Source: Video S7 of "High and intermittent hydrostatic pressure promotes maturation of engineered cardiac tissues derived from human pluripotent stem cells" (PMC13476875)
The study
The authors build three-dimensional engineered cardiac tissues (ECTs) from human iPSC-derived cardiovascular cells (cardiomyocytes, endothelial cells, mural cells) in a collagen/Matrigel gel. They expose them to intermittent cyclic hydrostatic pressure ("MCTR", mechano-culture training; standard protocol 50 kPa, 1 h/day for 3 days after 2 weeks of culture) and test what this does to the tissue.

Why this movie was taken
The same training was applied to ECTs made from HPS1799, an iPSC line from a patient with familial dilated cardiomyopathy. Tissues were loaded with the calcium dye Calbryte 520 (green, brighter when intracellular calcium rises) and filmed by fluorescence microscopy with a FITC filter. The opening frame is labelled "HPS1799 Control" (no pressure training). The last frame is unlabelled and shows a differently placed tissue edge; a pressure-trained (MCTR) clip probably follows the control, but this is not certain. Whether beating is spontaneous or paced, the frame interval and the scale are not given for this movie.

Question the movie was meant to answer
What do the calcium oscillations look like in patient-derived ECTs without and with pressure training?

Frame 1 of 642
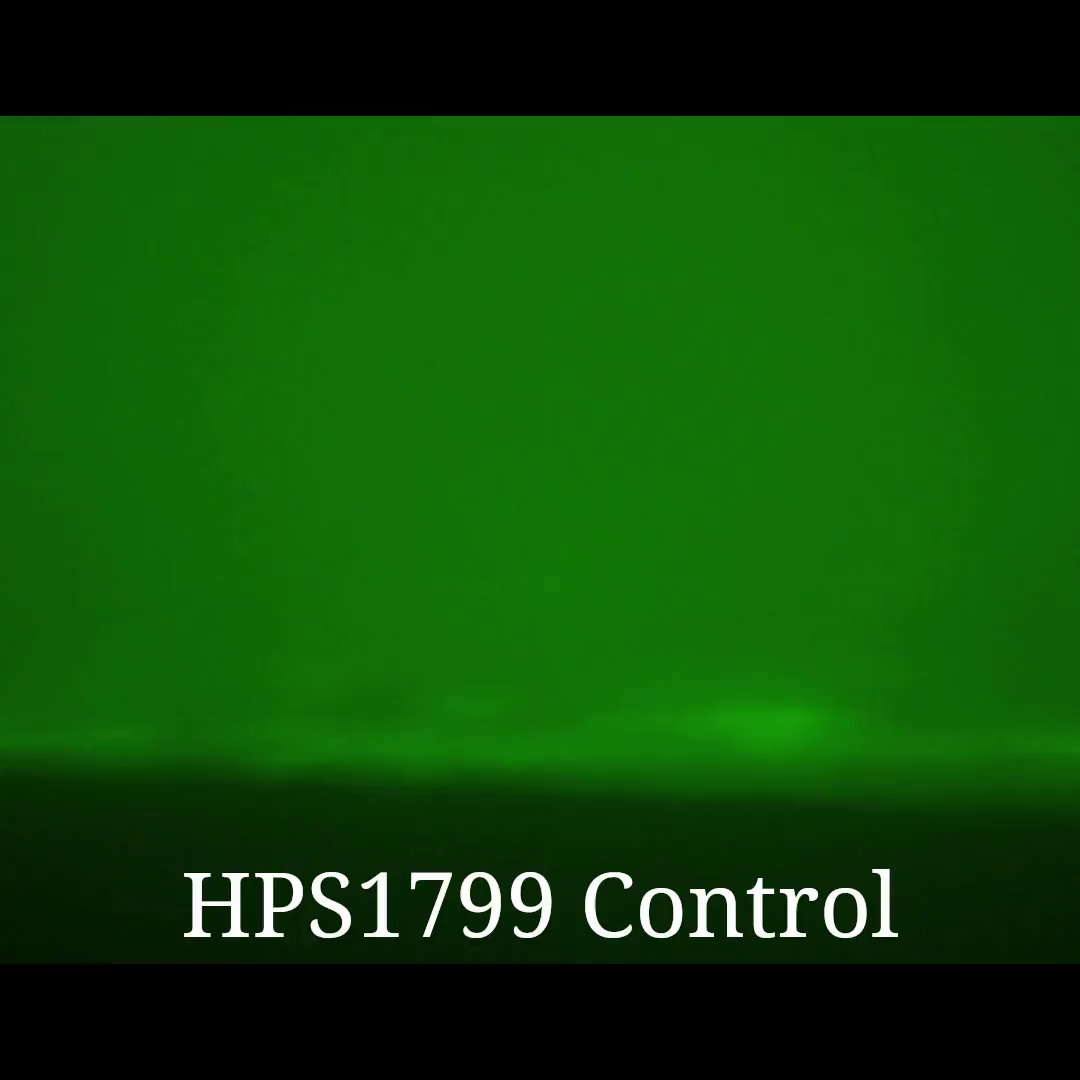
This engineered tissue packs cardiomyocytes, endothelial cells and mural cells, all derived from a familial dilated cardiomyopathy patient, into a collagen/Matrigel gel. In working cardiomyocytes, an action potential opens L-type calcium channels, and the entering calcium triggers a larger release from the sarcoplasmic reticulum through ryanodine receptors. Calcium binds troponin and the cell contracts; SERCA and the sodium-calcium exchanger then clear it and the cell relaxes. Gap junctions pass excitation between myocytes, so a well-coupled tissue should flash as a unit. In dilated cardiomyopathy this cycling is often weak or slow, though this line's defect is not given here. The movie asks what the oscillations look like without pressure training and, probably later, with it.

In this untrained control, the cells hold Calbryte 520 and give a diffuse, nearly even signal up to the tissue margin, beyond which the cell-free bath is dark. Individual cells cannot be resolved, probably because light from many depths overlaps. A brighter elongated patch along the margin could be a myocyte cluster with high calcium, or simply denser, thicker or better-loaded tissue, since a single-wavelength dye does not separate these. One frame cannot show whether the tissue is resting or mid-transient; the coming rise and fall must set that baseline.

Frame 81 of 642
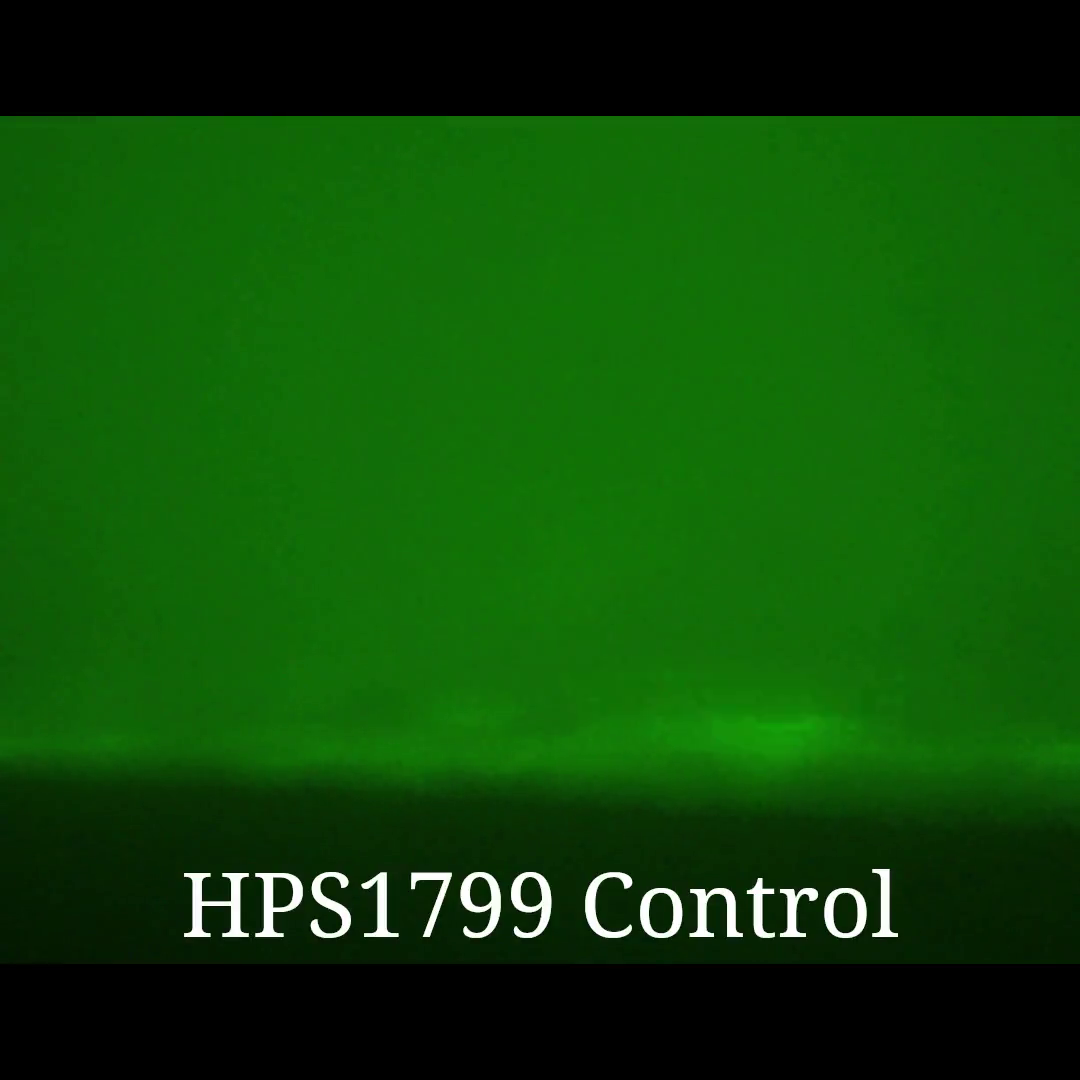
The untrained myocytes are beating: they release calcium, shorten and recover about every 20 frames, most clearly in the cluster along the margin. Its Calbryte 520 signal jumps near frames 17, 38, 60 and 78. Each rise takes two to four frames, as expected when ryanodine receptors open together, and the decline is slower, with the signal above half height for 10 to 14 frames. Frame 1 was therefore calcium-high rather than rest, and static density alone cannot explain the patch.

The margin and cluster draw away from the bath while calcium is high (25, 47) and lie nearest the bath while it is low (13, 35, 57). A free edge pulled inward is probably the tissue shortening, and its outward position relaxation. That movement could also carry the cluster in and out of focus and account for part of the brightness change.

The interior brightens by only about 1 to 2% with the early beats. Light from non-myocytes and out-of-focus layers may hide larger transients there, or its myocytes may cycle weakly; this does not show that they are uncoupled.

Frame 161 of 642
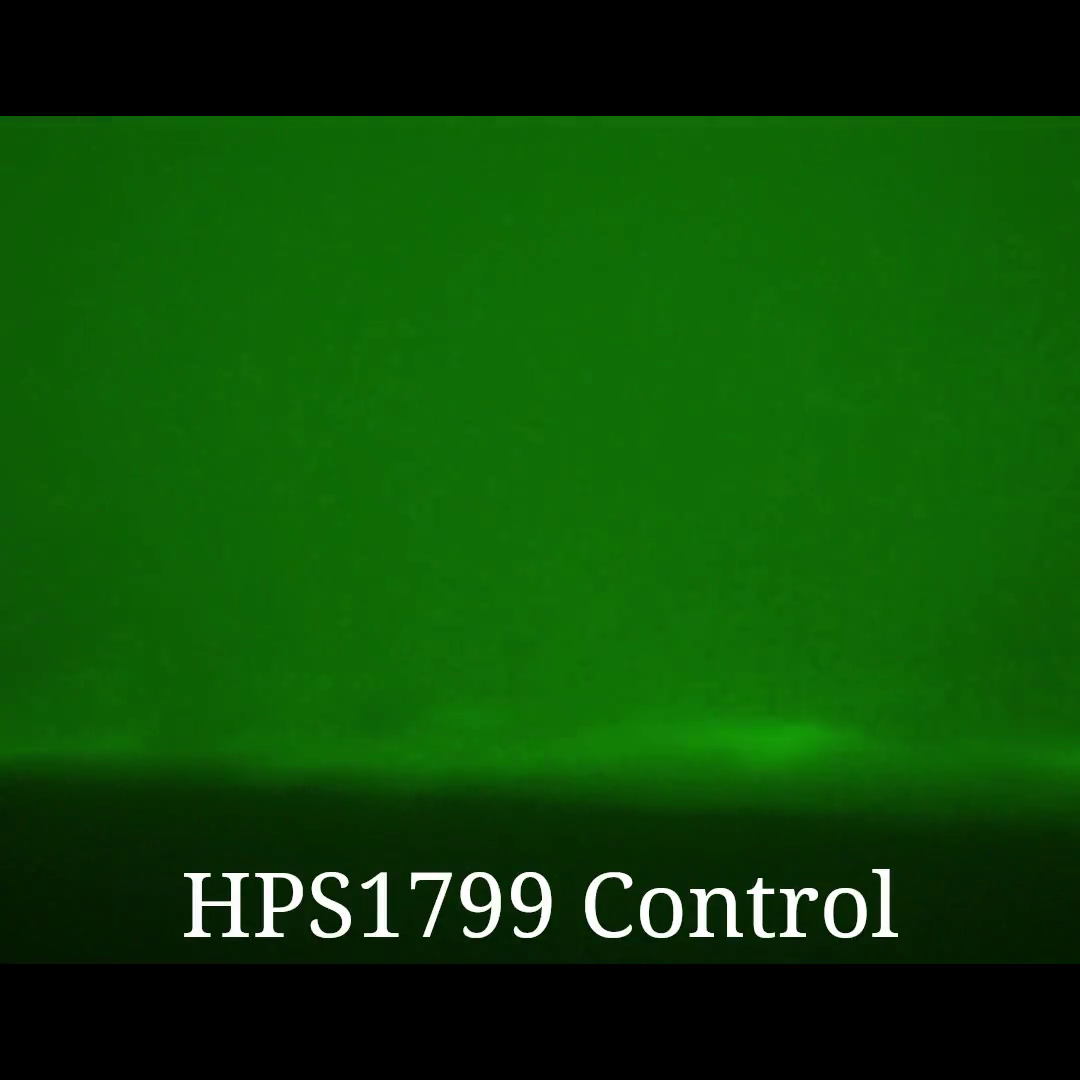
The untrained tissue keeps a steady beat, with new calcium releases in the marginal cluster near frames 100, 120, 140 and 160, again 20 to 22 frames apart. Between them SERCA and the sodium-calcium exchanger bring the Calbryte 520 signal back to similarly low levels, near 115 to 119, 135 to 139 and 157 to 159. The peaks stay alike, so nothing here suggests arrhythmia or failing release. A stable pacemaker region or external pacing would both fit.

Calcium leads shortening. At 101 and 121 the signal has already risen while the free edge still lies near the bath, and the edge is drawn inward only at about 107 and 127. Frame 161 catches the same moment: within two frames the cluster brightens strongly while the edge is still out. A rise this fast with little sideways movement is hard to explain by motion alone, though a depth shift could add to it. The interior still shows only slight brightness changes.

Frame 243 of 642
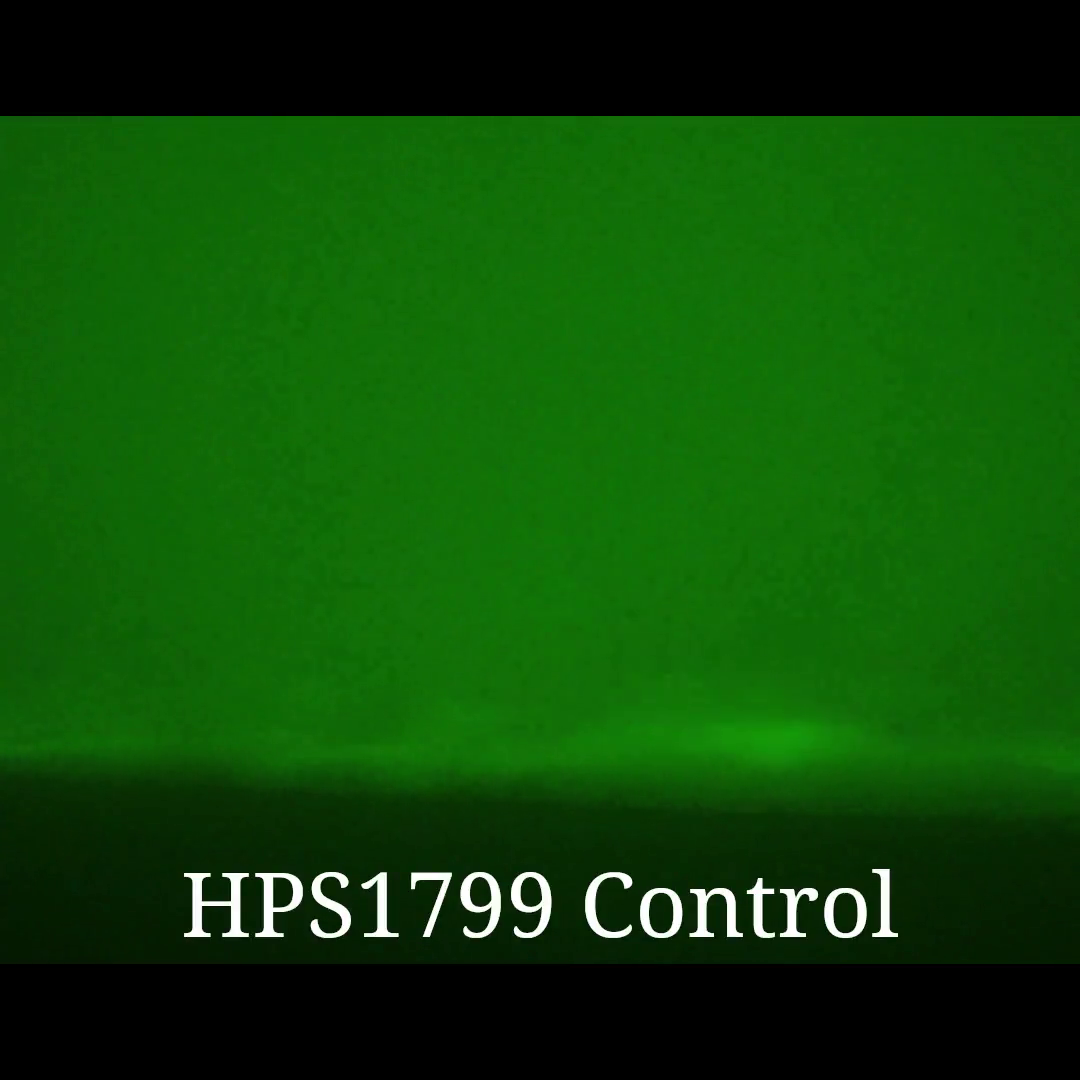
The untrained tissue couples each calcium rise to a shortening, and the rhythm holds. Releases begin near 182, 202, 222 and 242, still about 20 frames apart. At 188 and 229 the cluster's Calbryte 520 signal is high and the cluster is drawn inward, as expected while calcium-bound troponin permits cross-bridge force. At 175 and 219 it is dim and nearer the bath, so the outward position is relaxation.

Frame 202 falls at the very start of a release: the cluster is dim at 201 and strongly brighter by 203. Frame 216 lies in the decline that follows. Frame 243 is another upstroke, because the signal is still low at 241 and the edge has not yet moved inward, so calcium is rising before force.

At 161 and 201 the edge sits in the same place but the cluster differs strongly in brightness, so sideways movement alone cannot create the signal; movement in depth remains possible. Peaks show no rundown. The tissue next to the cluster brightens by about 2% with most beats, while the deeper interior changes less.

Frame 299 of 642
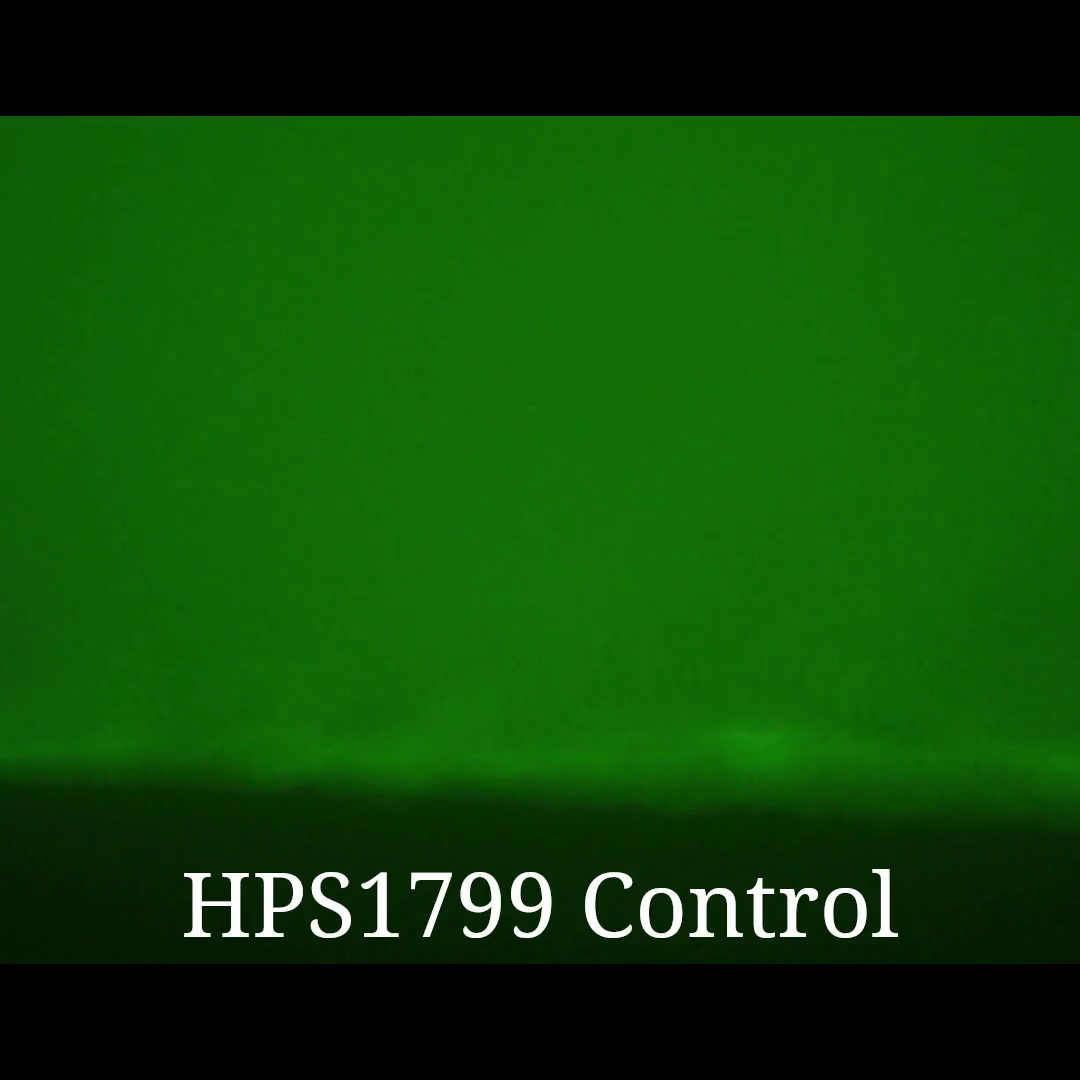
The untrained tissue repeats calcium release, shortening and relaxation in the marginal myocyte cluster. Calbryte 520 there is bright while the cluster is drawn inward near 251, 271 and 291, and dim while it sits nearer the bath at 261 to 263 and 281; by 299 it is dim and outward again, though not fully. This pairing fits cross-bridge force following calcium, then calcium removal by SERCA and sodium-calcium exchange letting the tissue lengthen, although movement in depth could still add to the signal.

The beat that began near 242 stays bright to 251 as the cluster moves inward, so most shortening happens after calcium is already up.

Releases follow near 264 and 284, so the repeat stays at 20 to 22 frames, the same rhythm as from the start. The less bright 271 is a later phase of its beat, since the signal peaks near 267, and not a weaker transient. The tissue next to the cluster brightens slightly with each beat; the deep interior shows no clear oscillation in single beats.

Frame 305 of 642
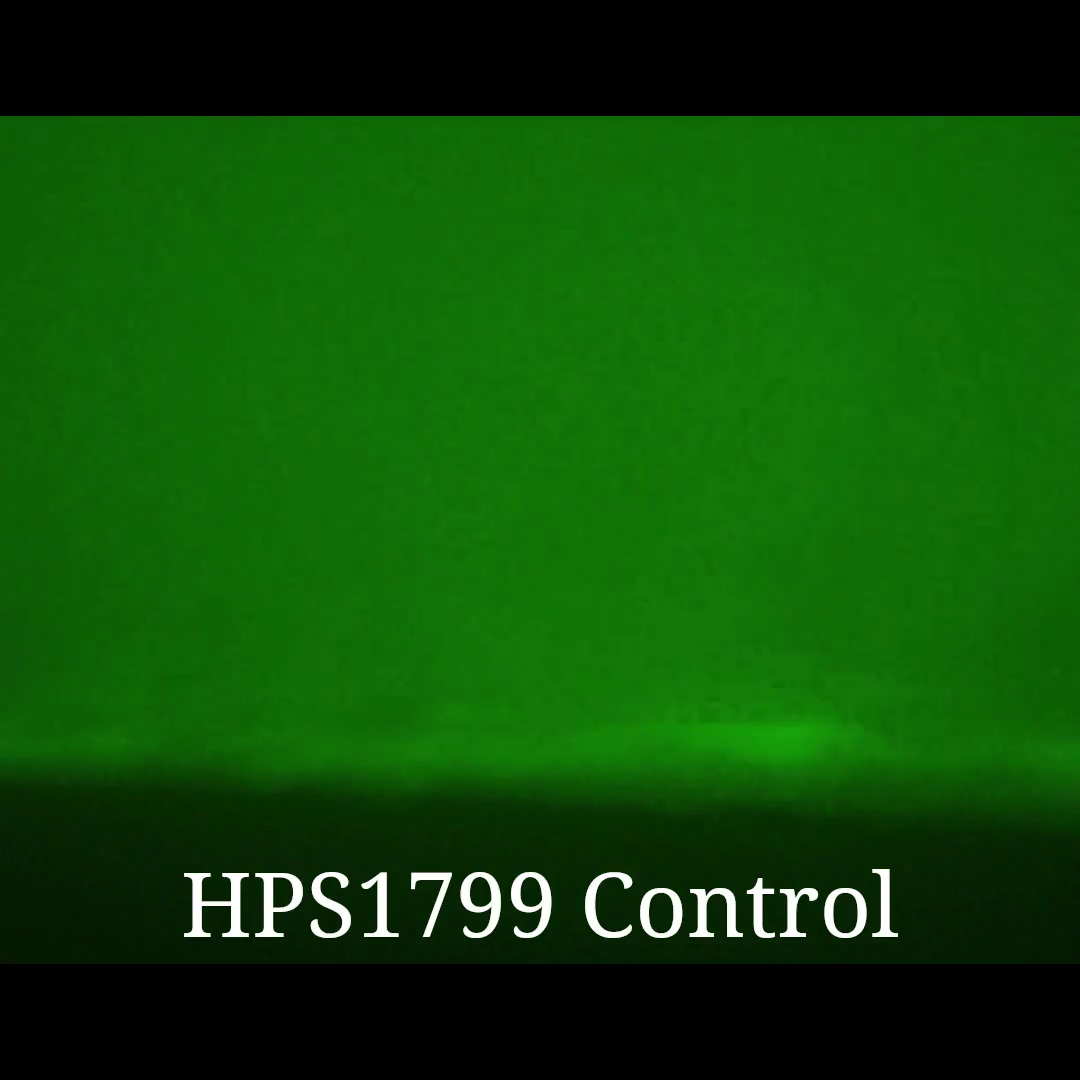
The untrained myocytes are releasing calcium for another beat, and this interval catches the upstroke before most of the shortening. The picture holds still from 299 to 303; by 305 the Calbryte 520 signal in the marginal cluster has risen almost to its peak, while the free edge has hardly moved inward. This order is expected, because calcium must bind troponin before cross-bridges build force. Sideways movement of the edge cannot explain the gain, although a shift in depth still could.

The bright region also stretches along the margin and its centre shifts slightly. Neighbouring myocytes have probably joined the transient, but small tissue movement could look similar, so I would not call it a conduction wave. The whole interior brightens in the same step, right up to the tissue farthest from the cluster. A uniform step of this kind probably reflects a refresh of the compressed picture, so I would not count it as calcium release there, and it slightly exaggerates the cluster's rise too.

The jump fits within two frames, about 20 frames after the release near 284, in step with the earlier beats.

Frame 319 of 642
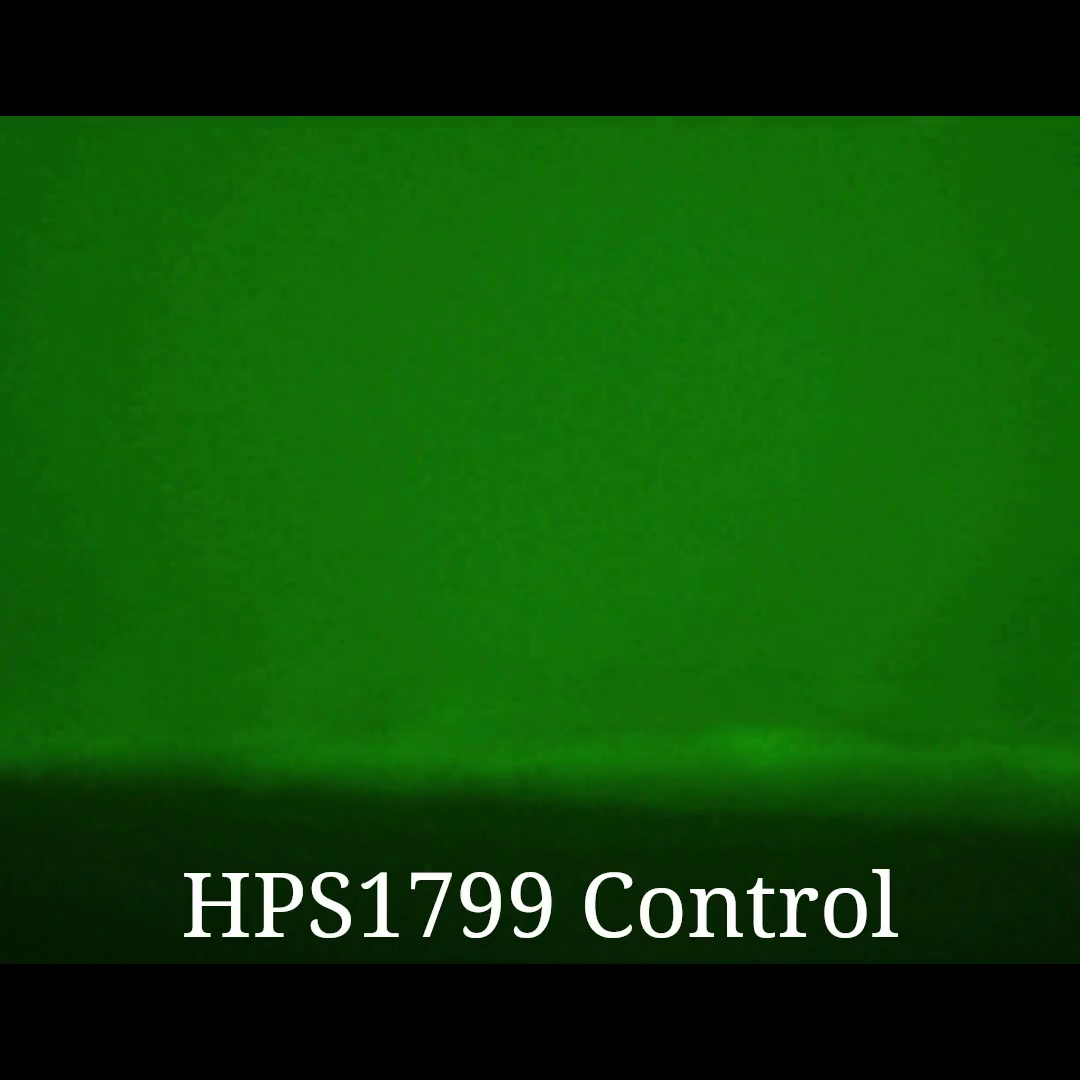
The marginal myocytes now complete the beat that began just before 305, moving from calcium release through shortening to recovery. From 305 to 311 the cluster's Calbryte 520 signal stays high while the cluster draws inward, confirming that most shortening follows the calcium upstroke. By 313 the signal has started to fall although the cluster is still retracted. It then dims and slides back toward the bath by 317 and 319. Calcium beginning to fall before the tissue lengthens is expected, since SERCA and sodium-calcium exchange must lower calcium before troponin and cross-bridges let go, although depth shifts could still alter brightness.

The rise took about two frames and most of the decline about eight. Without a frame interval or a trained tissue to compare, I cannot call this recovery slow or diseased.

Dim, outward states at 299 and 319 bracket one beat of about 20 frames. The deep interior keeps nearly all the brightness it gained at 305 while the cluster recovers, so that gain was not a calcium transient there. The tissue beside the cluster does dim with it, which fits local cycling or scattered cluster light.

